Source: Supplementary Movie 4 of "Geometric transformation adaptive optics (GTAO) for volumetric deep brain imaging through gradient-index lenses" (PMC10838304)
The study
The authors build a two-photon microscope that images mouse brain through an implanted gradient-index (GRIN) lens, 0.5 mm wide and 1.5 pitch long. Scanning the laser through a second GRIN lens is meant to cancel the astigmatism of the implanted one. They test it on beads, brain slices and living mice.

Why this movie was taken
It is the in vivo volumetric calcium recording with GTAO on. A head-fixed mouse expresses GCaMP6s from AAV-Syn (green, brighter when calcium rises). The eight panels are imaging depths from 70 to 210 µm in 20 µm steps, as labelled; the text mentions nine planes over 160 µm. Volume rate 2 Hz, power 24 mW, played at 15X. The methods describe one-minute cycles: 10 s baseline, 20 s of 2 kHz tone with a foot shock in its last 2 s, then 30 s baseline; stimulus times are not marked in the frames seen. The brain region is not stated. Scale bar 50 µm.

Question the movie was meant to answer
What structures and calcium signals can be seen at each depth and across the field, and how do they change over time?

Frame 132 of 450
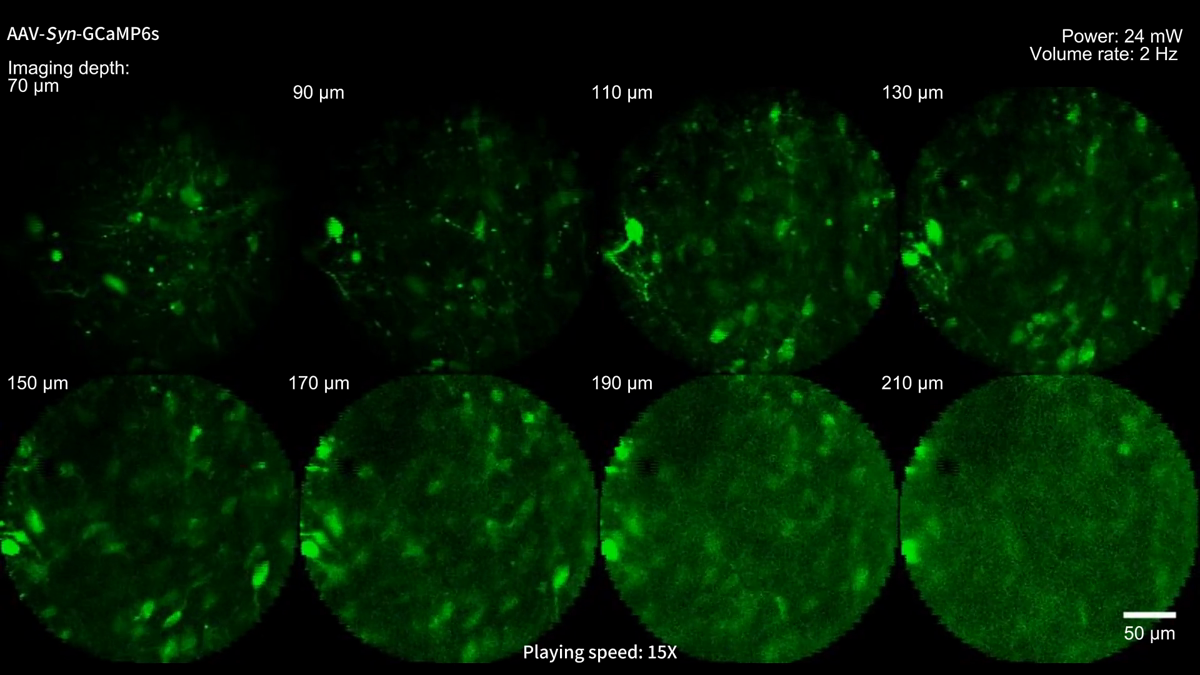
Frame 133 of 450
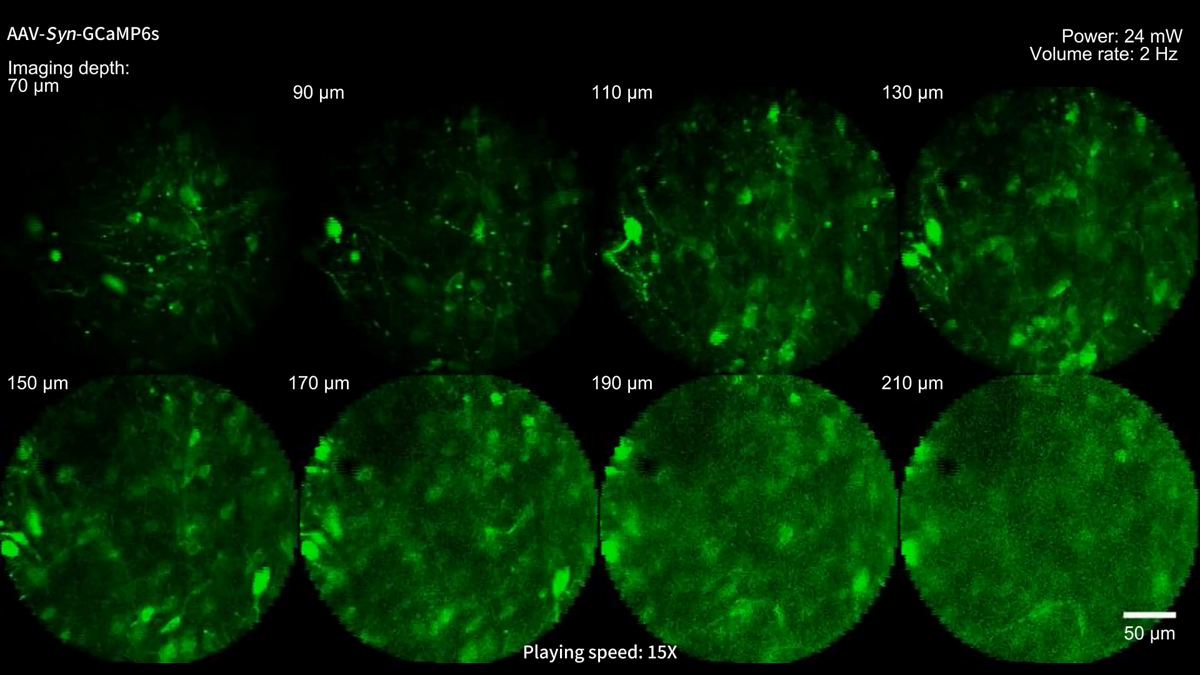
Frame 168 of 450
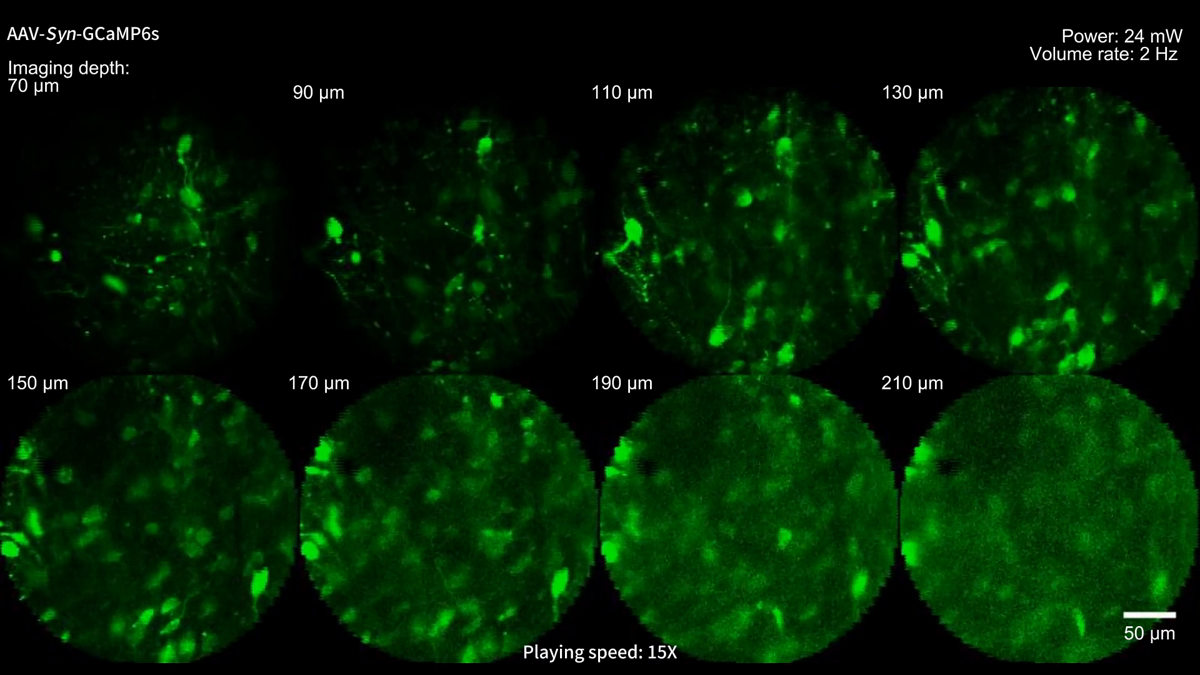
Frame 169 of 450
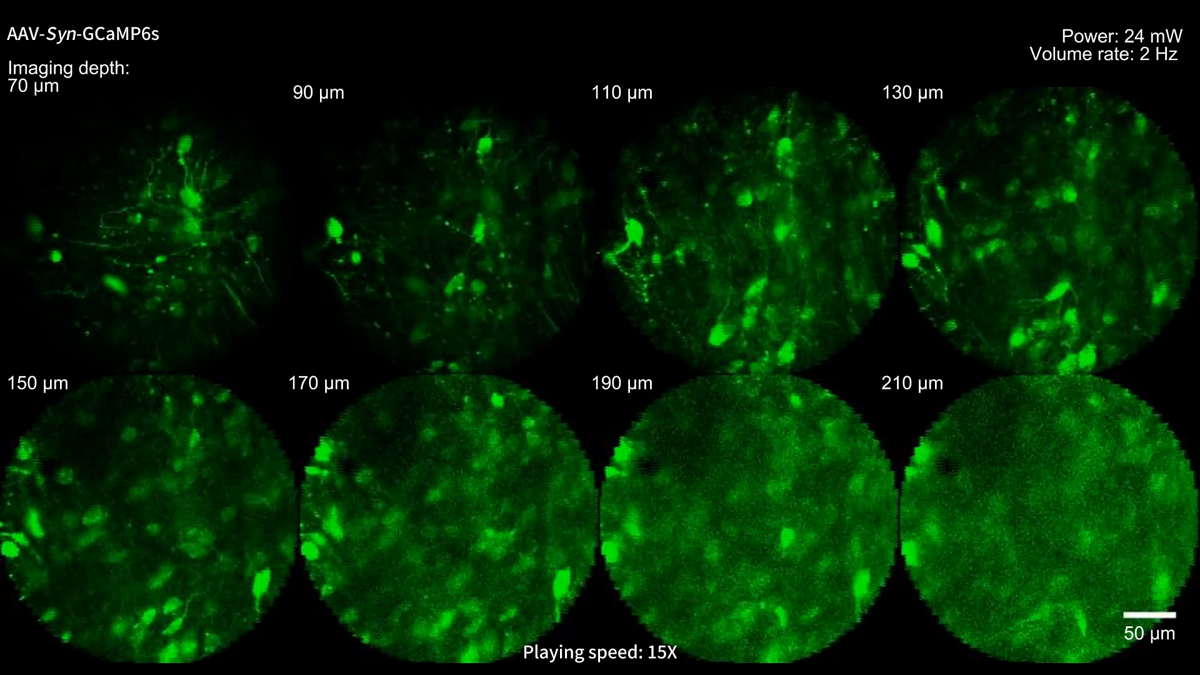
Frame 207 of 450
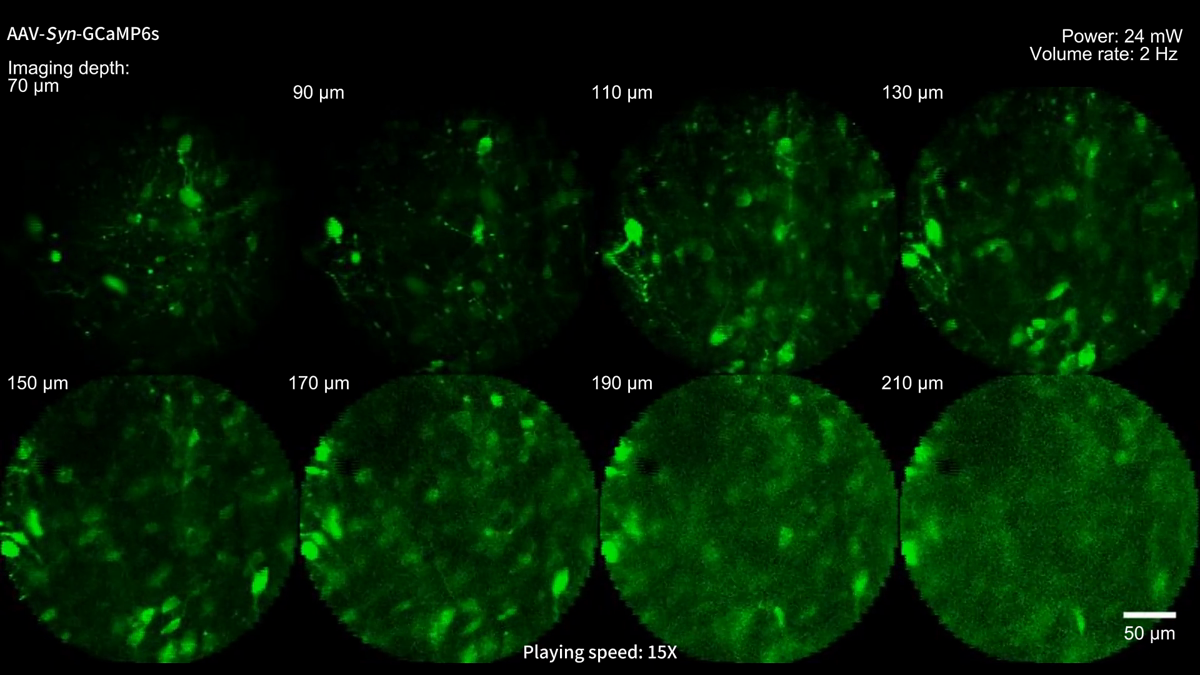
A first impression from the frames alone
One side of the field stays almost fixed through 210 µm while the rest slides 10–20 µm. Seen: in the close-ups the bright edge cells on this side at 210 µm keep nearly the same place in frames 1, 142, 321 and 411, while cells on the opposite side at 190 µm are clearly displaced in the last three. The notes recorded an immobile neuron only at 110 µm. A purely depth-dependent shear would not leave cells at 210 µm fixed on one side. Inference, two readings: tissue on that side is tethered, for example by scar or adhesion to the implant, or these deep bright patches are axially blurred light from the immobile saturated neuron nearer the lens. The second reading would mean that some 'edge cells resolved in depth' are not separate cells, which bears on how well the edge is corrected.

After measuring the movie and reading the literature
One field edge moves least during brain movements
In one mouse recording, when the brain shifts beneath the implanted lens most of the picture slides by about 10-15 µm while the left edge moves only about a quarter as far; shear against the lens and the lens's curved focus explain part of this, and the cause of the left-right difference is untested.

What cannot be settled comes first: one movie of one animal, no histology, no tilt measurement and no other movie able to test repetition (0 of 3). The cause is therefore inferred.

What is seen: over five motion bouts the centre of the field at 170-190 µm slides about 10-14 µm at frames 141, 321 and 411. The left edge, which carries the very bright neuron, follows far less. At 190 µm its gain is 0.30 against 1.00 at the centre and 0.81 at the right; left is below right in 5 of 5 planes from 130 to 210 µm. The fall persists with bright cells masked, though at 170 µm masking raises the left value from 0.27 to 0.40. Imposed shifts are recovered at that edge, fully at 150-190 µm and 0.89 at 210. 'Fixed' is too strong: 3 of 3 left patches still move, with gains of 0.11-0.29, against 0.64-0.71 for the one right patch measured.

The background is shear. Central gain rises from 0.12 at 70 µm to 1.0 at 190 (0.86 at 210), as if tissue at the lens face were held. The paper shows bowl-shaped focal surfaces with rims nearer the lens, so rim cells lie shallower than labelled and should move less. I infer that this suffices at the right edge but not at the left: at 150 µm, at similar radii, one left cell has 0.20 and one right cell 0.64. Tissue fluorescence also begins later on the left and top. Tilt, a wedge of non-fluorescent tissue or a tether would each fit. Against a tether, the rim of the brain slice in Movie 1 also lights up later on the left and top than on the right, by perhaps 10-20 µm, so some tilt may be optical.

The blur reading is only partly supported. Light from the 110 µm neuron is unlikely given positions and gains, but its trace is clipped and neighbouring planes correlate at 0.83-0.87. Smear of other edge cells over 150-210 µm is suggested by depth-independent gain in 3 of 4 patches; the fourth rises with depth, as real shear would. Correlations do not decide, since different patches correlate as highly. So patches seen at 210 µm are weak evidence about tissue at 210 µm, and edge cells should not be counted separately at each depth without a check.

The paper has the curvature, not the uneven motion. The nearest opened outside paper, PMC12048154, has the optics but, in the passages read, no tissue shear. A caution for registration and cell counts; modest biology.

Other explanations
1. Deep left patches are light from the 110 µm neuron. Test needed: an unsaturated trace; it cannot be run, the soma is clipped. Against: two of three patches lie about 35 and 60 px away; in the nearest column the peak moves from y 134-139 (90-130 µm) to 147-149 (150-210), and gain from about 0-0.08 to 0.20-0.29. Not against: residual correlation of the 150 µm patch is 0.83 and 0.87 with the 90 and 130 µm soma (0.22 with the clipped 110 µm one). 0.15.
2. Axial smear of edge cells across 150-210 µm, as a contributor. For: gain is flat with depth in 3 of 4 patches (lower left 0.13/0.12/0.11 at 170-210; upper left 0.16/0.18/0.18/0.14 at 150-210; right 0.64-0.71 at 130-210). Against: the fourth (left middle) rises 0.20/0.23/0.27/0.29, as shear would. Adjacent-plane correlations (0.71-0.96) do not prove identity, because different patches correlate as highly (upper left 170 with left middle 150: 0.90; right 130 with upper left 150: 0.83). Published bead axial FWHM with GTAO is only about 15-20 µm (Fig. 1o), so a 60 µm streak needs clipping and display gain as well. 0.6 as contributor; not the sole cause, since the asymmetry is present at 150 µm and after masking.
3. Truncation, clipping or registration bias: shift control, inner masked tiles; rigid registration cannot make differential motion, and the lens-fixed spot shifts no more than 0.7 px at 190-210 µm. Non-rigid registration is not described but not excluded by test. 0.07.
4. Symmetric field curvature alone: predicts equal rim slowing; left/right differ in 5 of 5 planes. 0.1.
5. Optical tilt or decentre plus curvature: not excluded, see Movie 1. 0.35.

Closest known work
Nearest opened: PMC12048154 (keyword passages): curved focal surfaces, enlarged lateral PSF and cross-contamination in 0.5 mm GRIN endoscopes. Same: the optics and the risk of mixing edge cells. Differs: no differential tissue motion in the passages read. PMC10838304 (source, opened): same lens and residual field curvature; no motion map. Not opened, abstract openings only: PMC8770436 (finite-element micromotion strain at a stiff implant), PMC9142688 (PatchWarp, non-uniform distortion correction). What is left as new: a measured gain map of shear under a GRIN lens, in one movie. Four searches only.

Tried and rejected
Unmasked tiles replaced because labels and aperture bias them. Windowed centroids for lower left at 130-150 µm and for the bottom cells jumped between objects; not used. The largest bout is poorly tracked: at about frame 137 the 190 µm centre and right tiles disagree in sign (plot), so the largest extremes are not quoted. Dark-spot tracking at 150-170 µm shows about 2 px shifts, probably a neighbouring cell. Checks returned no output. Movie 3 gains are meaningless at 1 px motion. Trace correlations do not establish cell identity. My earlier statement that every edge patch has flat gain was wrong: 3 of 4.

